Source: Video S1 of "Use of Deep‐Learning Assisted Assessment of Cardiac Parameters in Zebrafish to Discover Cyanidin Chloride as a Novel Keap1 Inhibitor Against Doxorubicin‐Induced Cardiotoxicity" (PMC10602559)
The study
The authors film the hearts of zebrafish larvae, with or without the chemotherapy drug doxorubicin (known to be toxic to the heart), measure the beating by hand and with neural networks, and use this to screen natural compounds.

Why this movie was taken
It is one of a pair of heartbeat videos, control and doxorubicin-treated. This file is most likely the control; file order suggests this, but no label in the frames confirms it. Single panel: one live larva, anaesthetised with tricaine, about 100 hours post-fertilization. Green is eGFP; the main text says the line is Tg(cmlc2:eGFP), which marks cardiomyocytes, whereas the supplement's list says Tg(cmyb:eGFP). The body is also visible in the green-toned image. The methods give inverted-microscope recording at 50 frames per second for 2 s; whether this 52-frame file keeps that rate is not stated. No clock or scale bar.

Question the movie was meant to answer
How does the larval heart beat in this condition, in rate, shape and change in chamber size?

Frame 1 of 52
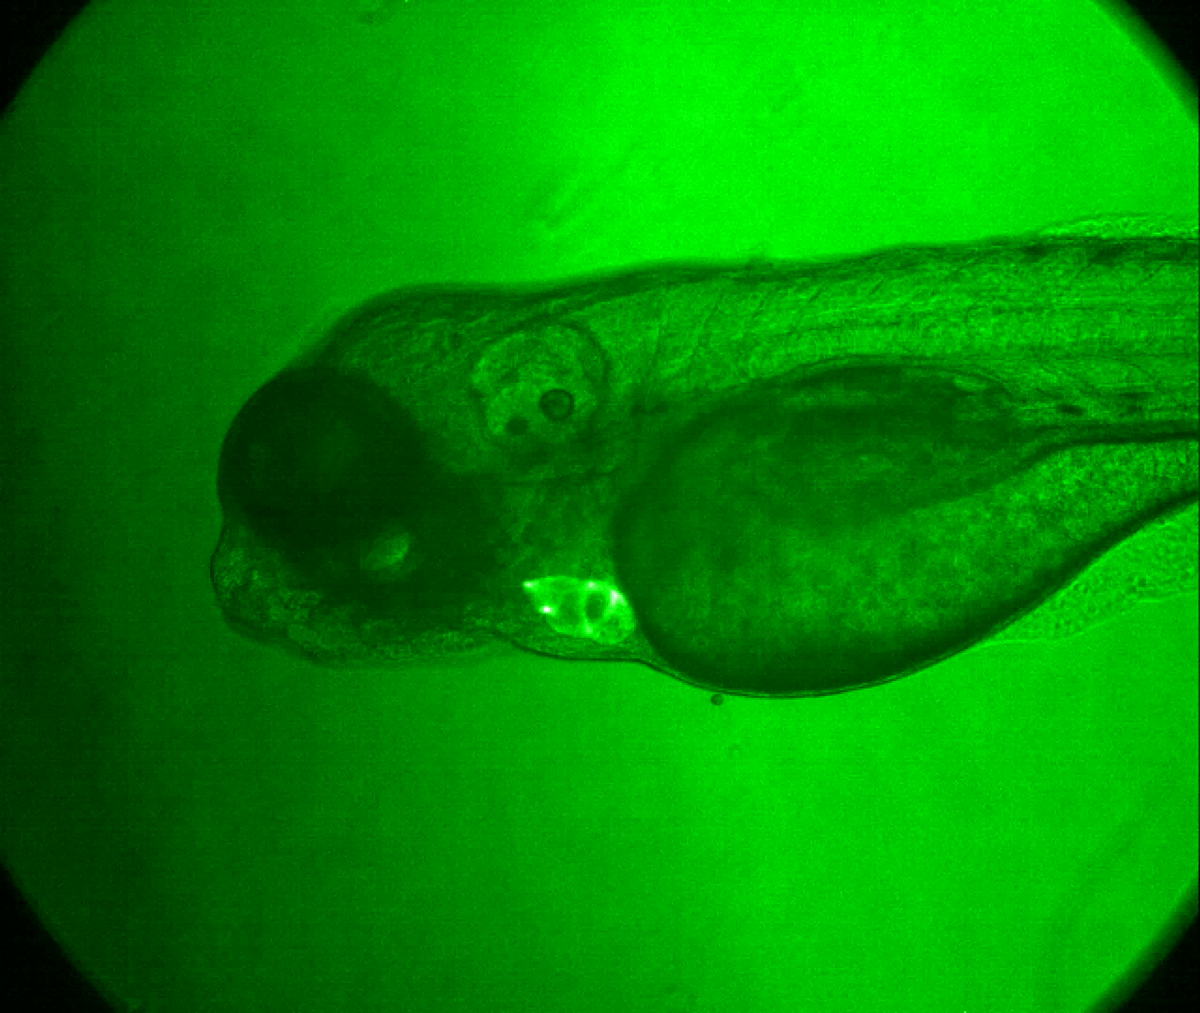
The heart of this larva, about four days old, is a two-chambered pump lying in the pericardial cavity between the jaw and the yolk. The eGFP outlines its muscular walls rather than scattered blood cells, which fits the cardiomyocyte reporter cmlc2 better than cmyb.

In zebrafish at this stage, venous blood collects near the yolk and enters the thin-walled atrium. Pacemaker cells at that inflow start each beat. Excitation crosses the atrium, pauses at the atrioventricular canal, then sweeps the ventricle, which ejects blood headward through the outflow tract. In each cardiomyocyte, calcium entry triggers sarcomere shortening, and calcium removal lets the chamber relax and refill. Doxorubicin can injure these cells, so this larva, probably the untreated control, would set the baseline for rate, shape and size change.

Here the heart is compact, and the wall between two darker lumens probably lies near the atrioventricular junction. The head-side part is then most likely ventricle and the yolk-side part atrium, although the chambers overlap in this side view. The pericardial wall lies close beneath the heart without obvious swelling, so there is no sign of marked oedema. Both lumens appear open, but one frame cannot establish the beat phase or rate.

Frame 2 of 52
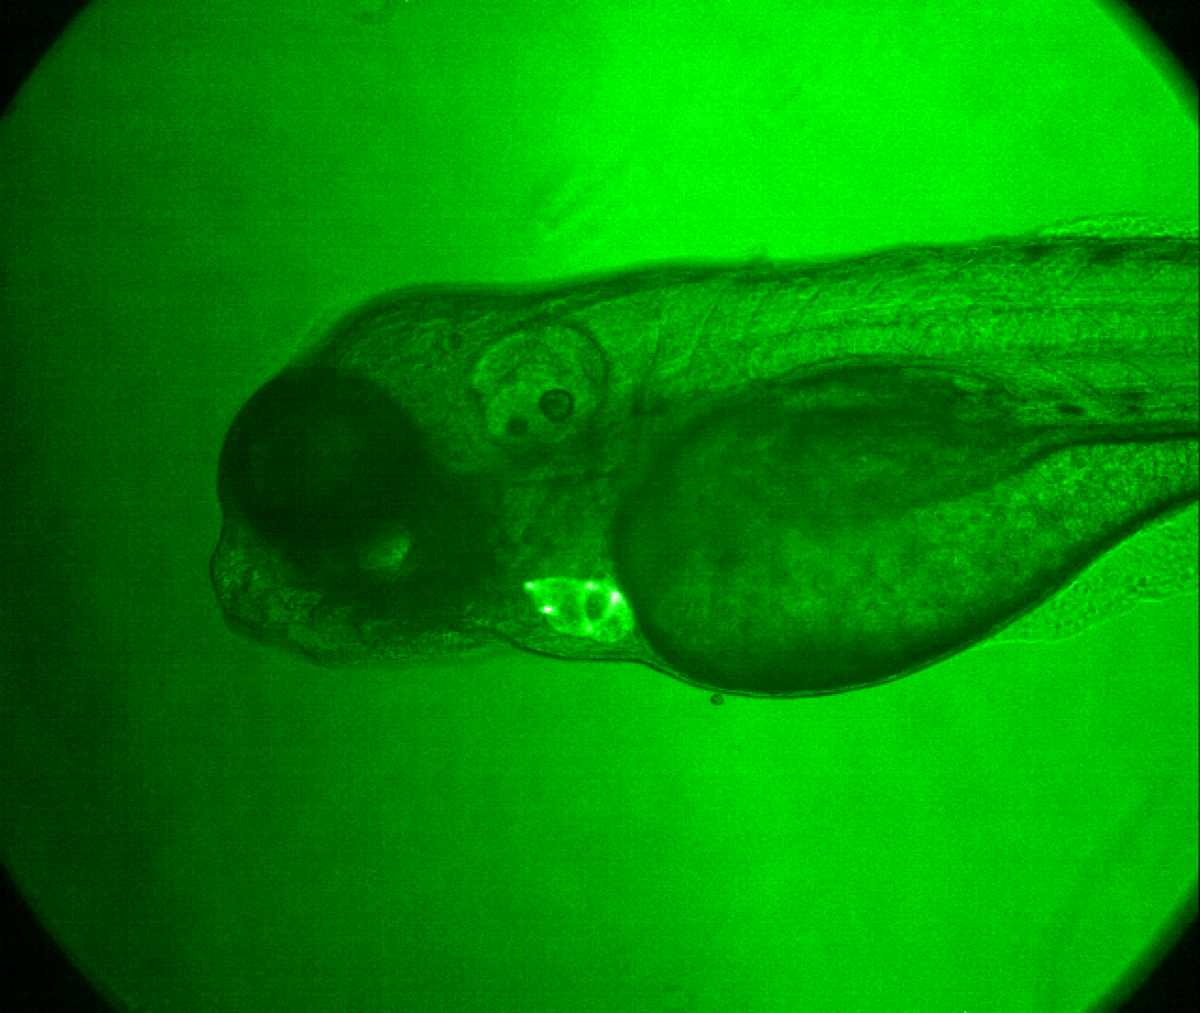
The heart is contracting slightly over this single frame step. Its outline shrinks by about 5%: the head-side tip shifts toward the yolk, the upper wall near it sinks, the lower wall rises, and the atrial margin against the yolk sits very slightly further inward. The surrounding tissue stays still, so inward movement on several sides at once fits shortening cardiomyocytes better than drift or a tilt of the whole heart. The head-side lumen narrows a little, but both lumens stay open, and one step cannot show which chamber leads.

Only a small change is expected if the file keeps 50 frames per second. One step would then last about 20 ms, whereas larval zebrafish hearts of this age usually take roughly 300–500 ms per beat, and tricaine can slow them. Sarcomere shortening would have had time to produce only a small wall movement. The direction of the next wall movements will show which chamber is active.

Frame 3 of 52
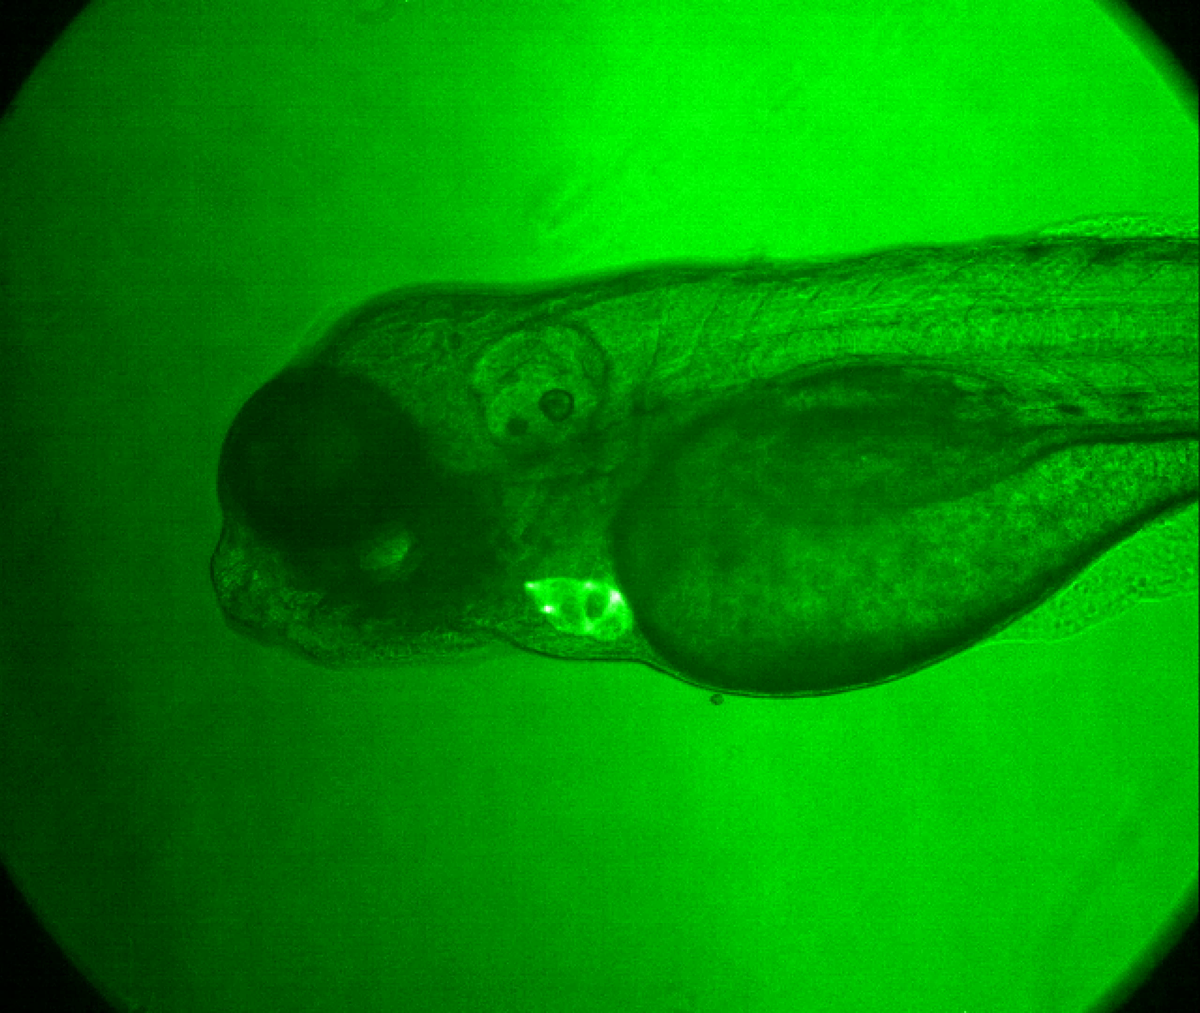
The ventricle, most likely the head-side part, is probably still contracting, and the yolk-side part shrinks alongside it. The dark head-side lumen is about a fifth smaller than one frame earlier, the lower heart wall rises again along both parts, and the eGFP-bearing wall looks denser, as expected when shortening cardiomyocytes thicken. The head-side tip hardly moves, so this is probably the later, slower part of a stroke that began before the recording.

The wall between the two lumens moves slightly toward the head and the yolk-side lumen also narrows a little. If the yolk-side part is the atrium, shrinking with the ventricle is unexpected, because the two chambers normally contract and relax alternately in zebrafish larvae (PMC8771564). Early atrial shortening, overlapping ventricular muscle, or a junction pulled along by the ventricle could each explain it. Blood flow itself is not resolved, so the phase remains provisional.

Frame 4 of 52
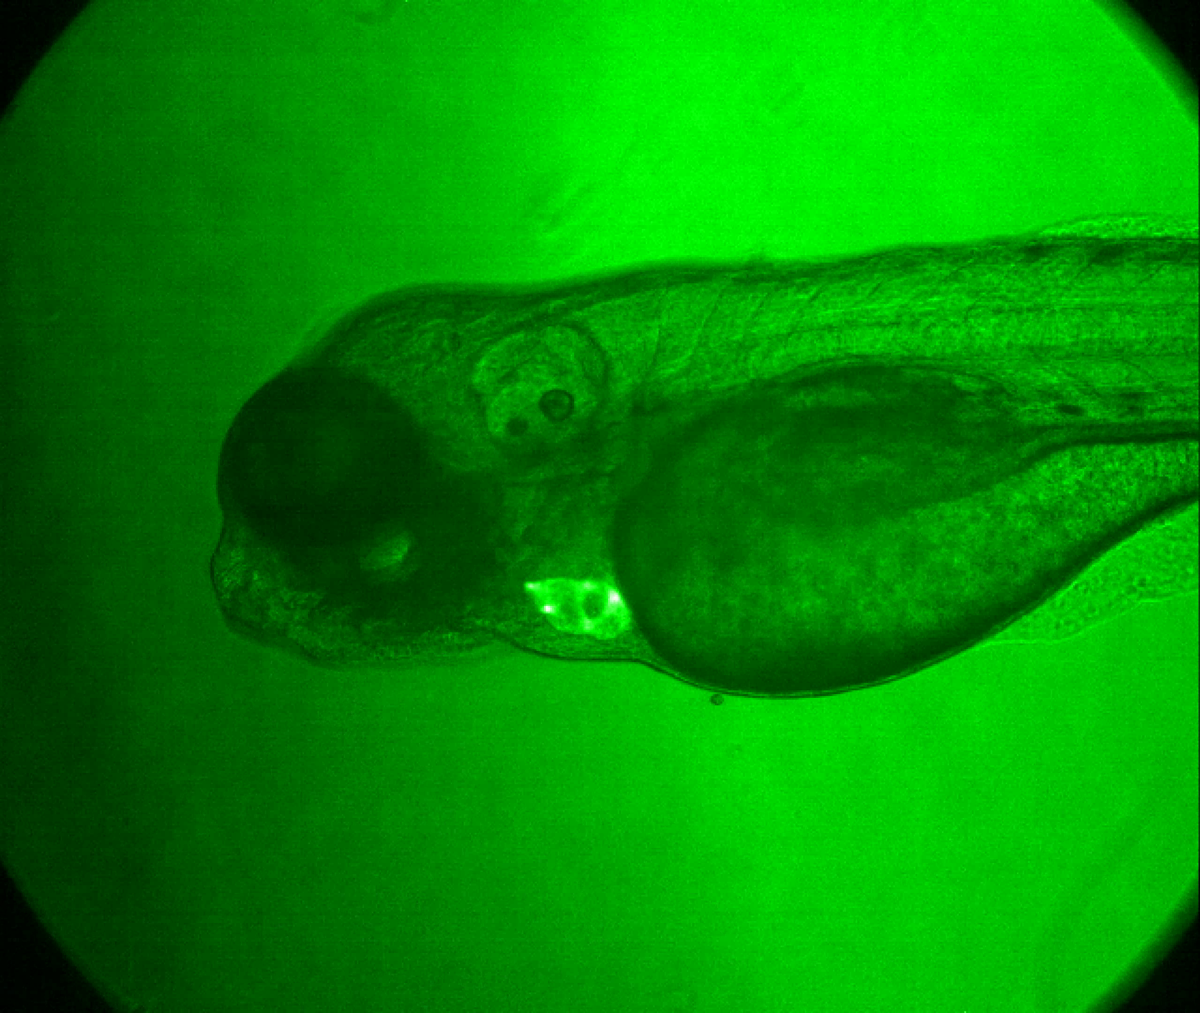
The yolk-side part, by position probably the atrium, keeps drawing in while the ventricle has nearly finished contracting. Its margin against the yolk pulls headward and its lower wall rises again, and it loses about 4% of its area. The head-side part loses only about 1%, and its tip and outer wall stay nearly still. This uneven movement argues against a tilt of the whole heart, which should have carried the ventricular tip along.

The ventricle is small, its lumen has narrowed further and its wall is dense, so it looks contracted rather than relaxed, and no filling is visible. The darker yolk-side lumen and the wall separating it from the ventricle shift headward together, so that lumen has moved more than it has narrowed. Atrial cardiomyocytes may be starting to shorten against a ventricle that has not yet relaxed, or the region may simply be recoiling after being pulled toward the yolk during the ventricular stroke.

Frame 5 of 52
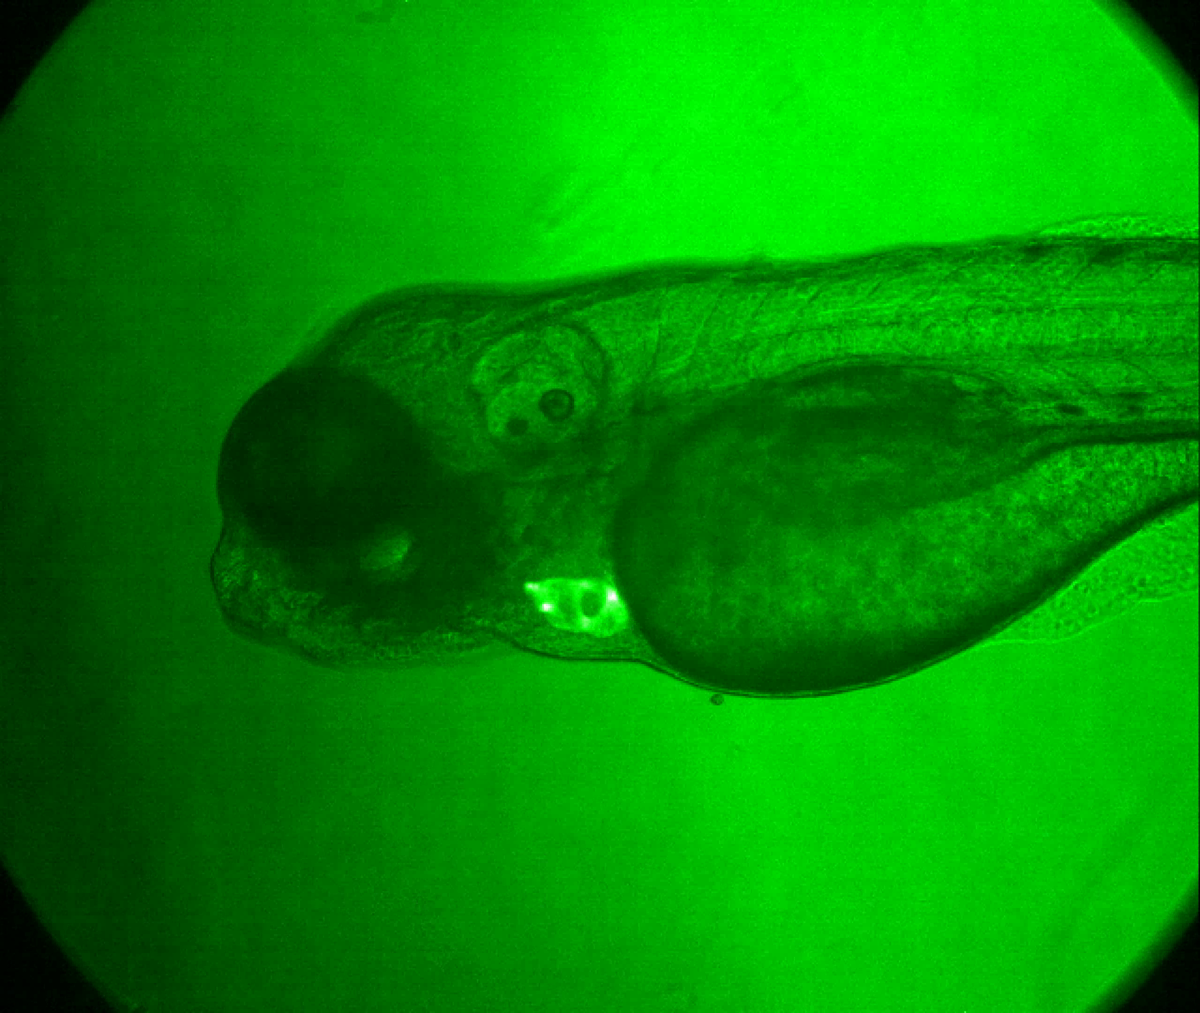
The ventricle is held small near the end of its contraction while the yolk-side part, probably atrium, goes on retracting. The yolk-facing margin moves headward again and the lower heart wall rises further, so the yolk-side part loses about 6% of its area in this step. The head-side part hardly changes. Its lumen is now the smallest so far and its wall is dense, as expected of cardiomyocytes still holding tension before calcium is cleared.

The yolk-side lumen keeps its size, looks rounder and moves headward as the outline around it tightens. It is therefore unsafe to treat this dark space as the whole atrial cavity. It may be blood space near the atrioventricular canal, or a section of an overlapping chamber turning into focus.

Atrial shortening, or recoil of the atrioventricular region after the ventricular stroke, could both produce this retraction. No ventricular filling is visible yet, so blood transfer between the chambers cannot be claimed.

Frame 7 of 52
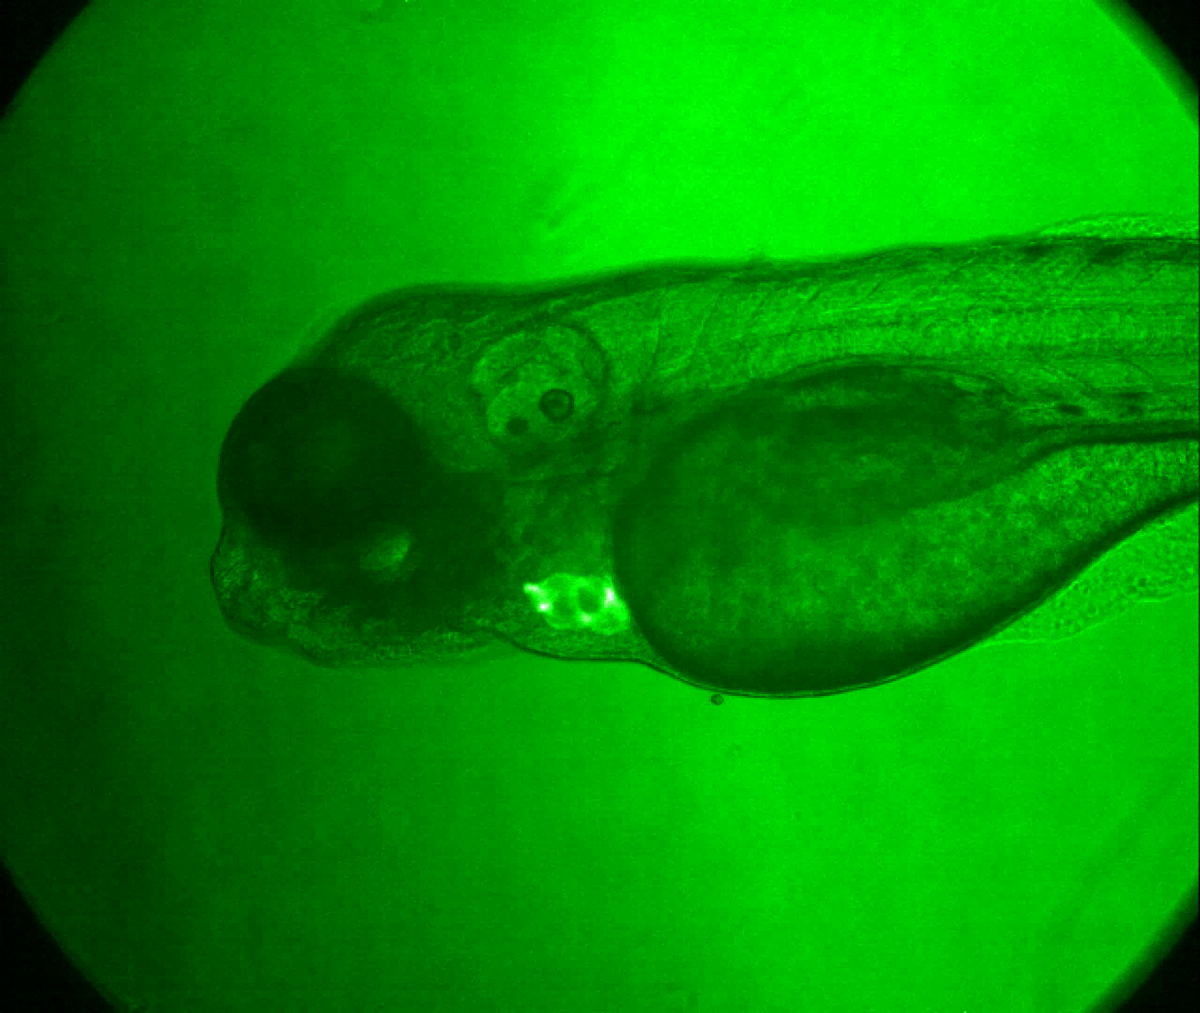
The ventricle begins to fill while the yolk-side part, probably atrium, is near its smallest. The presumed ventricle becomes rounder: its upper wall, nearly flat before, bulges outward, and its lumen stands out more clearly. Most of this change comes in the last frame step. The head-side part gains about 9% in area, whereas the yolk-side part loses only about 2% as its lower wall rises a little further. Grooves appear above and below the wall between the lumens, probably marking the atrioventricular junction.

These opposite movements fit some transfer of atrial blood into a ventricle that has started to relax, and they do not fit a shift of the whole heart. Other work describes atrial contraction as the main drive for ventricular filling in zebrafish (PMC8771564). The visible atrial loss is small, however, so recoil of the ventricular wall or rotation of overlapping chambers probably contributes. Incoming blood would stretch the ventricular cardiomyocytes and load their sarcomeres before the next excitation. The yolk-side lumen itself has not shrunk.

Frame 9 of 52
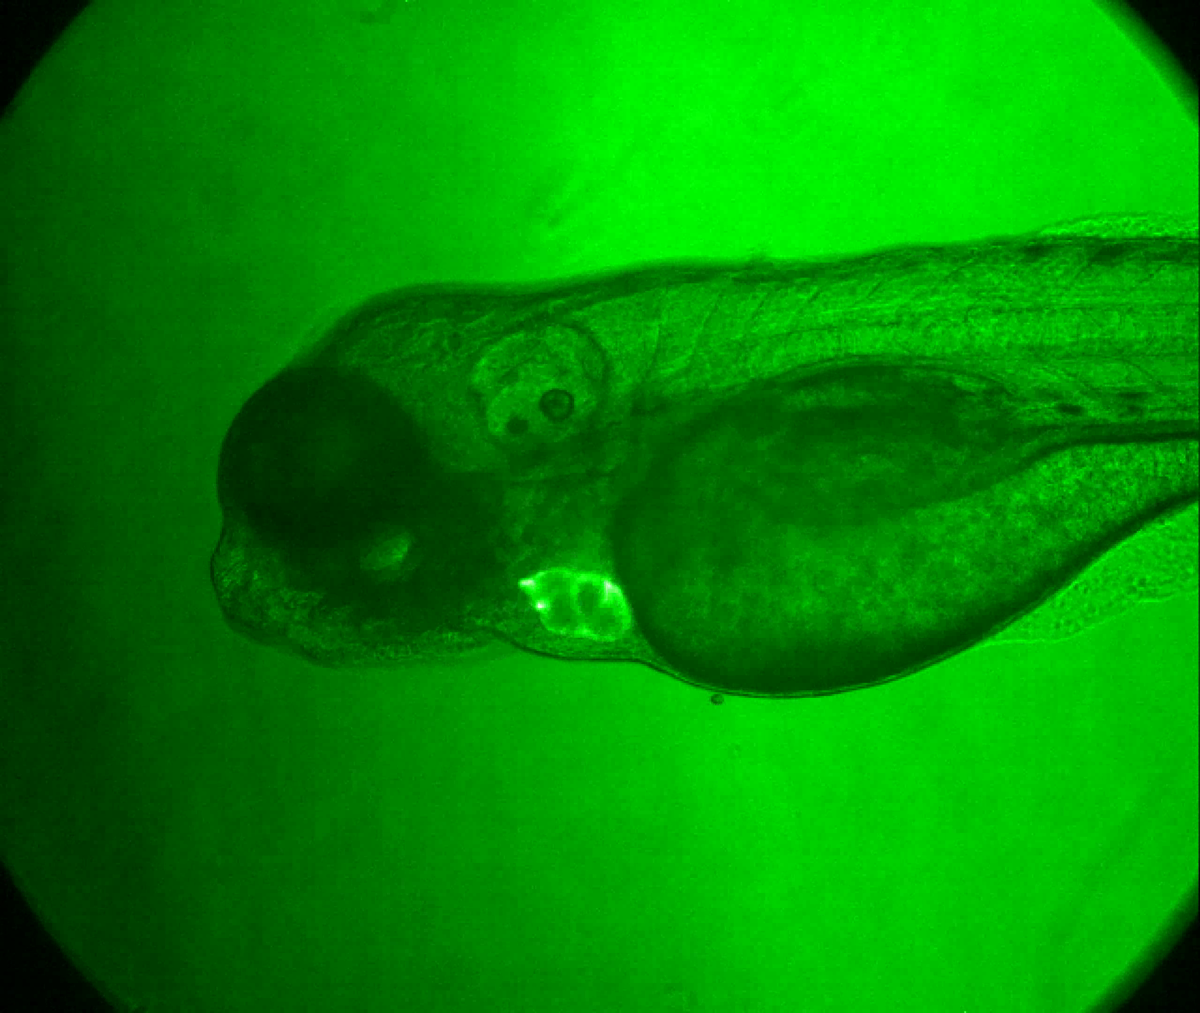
The heart fills rapidly in both visible parts at once. Over two frame steps its outline grows by about 30%, and the head-side and yolk-side parts gain almost equally. The head-side chamber widens and its upper wall bulges further. The yolk-side part reverses its slow inward movement: its lower wall drops toward the pericardial floor, its yolk-facing wall bows outward, and a larger dark space opens along its lower side. The lower groove between the lumens also flattens as the walls stretch into a thinner rim.

Blood passing from an emptying atrium into the ventricle cannot alone explain enlargement on both sides, so it is less certain that the yolk-side part is simply atrium. Cardiomyocytes are probably clearing calcium and releasing cross-bridges, so recoil and venous inflow reopen the chambers. Rotation of an overlapping chamber into focus could add to the larger outline. The expansion is much faster than the shortening that came before it.

